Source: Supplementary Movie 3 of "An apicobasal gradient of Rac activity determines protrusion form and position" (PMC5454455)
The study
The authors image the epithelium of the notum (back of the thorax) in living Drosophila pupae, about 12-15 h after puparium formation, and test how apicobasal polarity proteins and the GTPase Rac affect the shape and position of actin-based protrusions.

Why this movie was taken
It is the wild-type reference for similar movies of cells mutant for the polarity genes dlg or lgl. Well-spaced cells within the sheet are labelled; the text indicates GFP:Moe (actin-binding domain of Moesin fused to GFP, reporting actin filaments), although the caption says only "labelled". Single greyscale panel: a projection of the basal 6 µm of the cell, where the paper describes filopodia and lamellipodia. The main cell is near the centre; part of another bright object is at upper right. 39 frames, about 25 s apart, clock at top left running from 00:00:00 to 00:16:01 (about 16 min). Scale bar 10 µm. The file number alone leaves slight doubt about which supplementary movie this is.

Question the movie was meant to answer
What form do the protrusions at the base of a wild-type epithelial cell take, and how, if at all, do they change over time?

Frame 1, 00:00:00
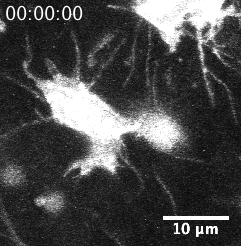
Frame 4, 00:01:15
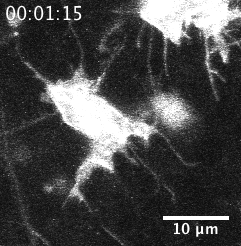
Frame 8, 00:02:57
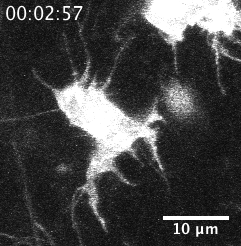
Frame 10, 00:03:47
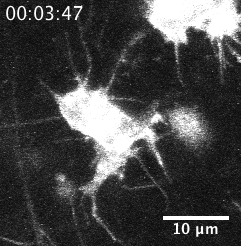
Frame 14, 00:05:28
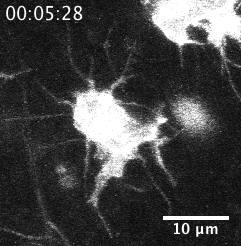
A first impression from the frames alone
A deeper or different layer may move in a sawtooth: slow creep, then abrupt reversal, while the epithelial cell stays put. Seen: the lobe does not simply drift. By eye it creeps toward the upper part of the field up to about 02:57, drops back by several micrometres by 03:47, creeps again to about 07:35, drops at 08:00, drops again between 08:51 and 09:41, creeps to about 12:13, drops at 12:39, and finally moves up strongly at 15:36-16:01. The hazy body on the opposite side roughly follows at least the first cycle and probably the later creep. The labelled cell's edges and filopodia show no matching jumps. Inference: the hazy bodies sit in tissue or body fluid that moves rhythmically or intermittently beneath the epithelium, for example pulled by contractions of internal tissue, with the basal surface sliding past it. The earlier notes recorded a shared direction but not the slow-then-fast pattern. Filopodia reaching into this space would be sheared repeatedly, which could contribute to bending, kinks and sudden disappearances. Alternatives are independently crawling blood cells, or changes in focus.

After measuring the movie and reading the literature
Deeper layer lurches back beneath fly skin
In one movie of a living fly pupa, blurred bodies lying around a nearly still skin cell shift together, creeping one way and sometimes snapping back by a few micrometres; what they are and what moves them was not tested.

Three things were not tested: what the blurred bodies are, how deep they lie, and what moves them. Nor did I test whether filopodia kink or vanish when the bodies reverse. The claim below is about motion in one animal.

In this wild-type pupal notum movie the labelled epithelial cell is almost still while blurred bodies on both sides of it shift. They shift together: the lobe on the right and the mean of the other bodies moved the same way in 26 of 29 steps, and 4 of 5 bodies correlate with the lobe (r 0.70-0.92; the fifth, 0.35, is not significant). A match without hand-picked positions agrees in 23 of 27 steps (r=0.65), although its window also holds a filament. The main cell and its neighbour twitch in step, but only 6-7% as far, so stage drift is not the main cause. The bodies do not move equally far (slopes 0.24-0.90), so this is not one rigid layer.

The uneven timing is less secure. The lobe made 23 upward steps averaging 0.87 um and 10 downward ones averaging 1.77 um (skew p 0.002). Of its 4 reversals, 2 are shared by other bodies, one is supported only by a filament, and the last is contradicted at frame 30. There is no clear period, and at 25 s per frame a faster beat could look like a creep. Some bodies also change brightness with position, so part of the motion is probably in depth.

The first reader thought no filopodia followed. One branch at lower left, the only one tracked, follows at 39% of the lobe's displacement (r=0.74; 0.52 without its largest step), while windows around the main cell hardly respond. Dragging is an inference.

Neither of the two other movies opened, dlg and lgl, shows reversals. There is no second wild-type movie, so genotype, age and animal cannot be separated.

The best reading is shared displacement of fluid or internal tissue under the epithelium. Swimming fat body cells have about the right speed but neighbours usually move independently. Muscle, heart or pressure as driver is conjecture.

Figures 1 and 2, Supplementary Figure 2 and the passages read in the source paper do not mention it. The nearest paper opened reports 'obvious tissue movement' in the notum at 12 h APF that obstructed imaging. What is left is a measured pattern from one short movie: a caution for measuring basal filopodia, and a reason to record faster and deeper with body and muscle markers.

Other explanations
1. Independently crawling or swimming cells (fat body cells, haemocytes). For: speed fits (2.5-3.5 um/min, PMC6113741, against about 2 um/min); unequal slopes and body E. Against: 26 of 29 shared steps; neighbouring fat body cells usually move independently (PMC12148041). About 0.1.
2. Whole-sample movement. For: the epithelium twitches in step with A (r 0.55-0.58). Against: only 6-7% as far. As sole cause about 0.05; a body contraction as upstream cause is possible.
3. Focus change or tilt. For: brightness tracks position in C, D and B. Against: A and F hardly or not; cell edges stay in place during 2-5 um shifts. As main cause about 0.1; some contribution likely.
4. Aliasing of a faster beat: shared motion real, creep-and-snap a sampling effect. Not testable at 25 s. About 0.25 as a modifier of the time course, so not added to the others.
5. Tracking error, or A being a lobe of the labelled cell. Against in frames 5-19, where A is separate; possible in frames 26-37, where it overlaps the cell. About 0.05 overall.

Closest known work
Nearest: PMC10958205 (opened): in the notum at 12 h APF 'obvious tissue movement' obstructed imaging; at 16 h some punctae beneath the epithelium, probably haemocytes and/or fat body, move over 5 min. Same tissue and stage. Left as new: tracks, shared step direction, reversals and one following filament, from one movie. Its own movie was not viewed and may show the same thing.
PMC6113741 (opened): pupal fat body cells swim actively at 2.5-3.5 um/min; similar speed, individual motion.
PMC12148041 (opened): fat body cells in the dorsal thorax swim by random walk, neighbours usually independent; some residual haemolymph flow allowed.
PMC12393715 (opened): passive floating of fat body cells mentioned; no reversals in passages read.
PMC9117934 (opened): slow z drift in notum imaging only.
PMC3104346 (opening only): dynamic basal notum filopodia; nothing on dragging in what was read.

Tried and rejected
- Regular rhythm: no convincing step autocorrelation.
- Repeat in dlg and lgl movies: none by template matching.
- 'No filopodia follow': rejected for 1 lower-left filament branch; holds for windows around the main cell.
- Four clean reversals: only 2 of 4 shared by other bodies, 1 supported by a filament, 1 contradicted at frame 30.
- Rigid sliding layer: not supported, slopes 0.24-0.90.
- First centroid tracking slid onto cell or filaments and was replaced.
- Local-motion map at the left margin mixes filaments and hazy bodies; only the filament branch window is used.
- Not run: skew of A without its largest step; link-blind tracking of each body; coincidence of reversals with kinks or losses.
- Searches on pupal muscle, heart and body movement: no direct match.

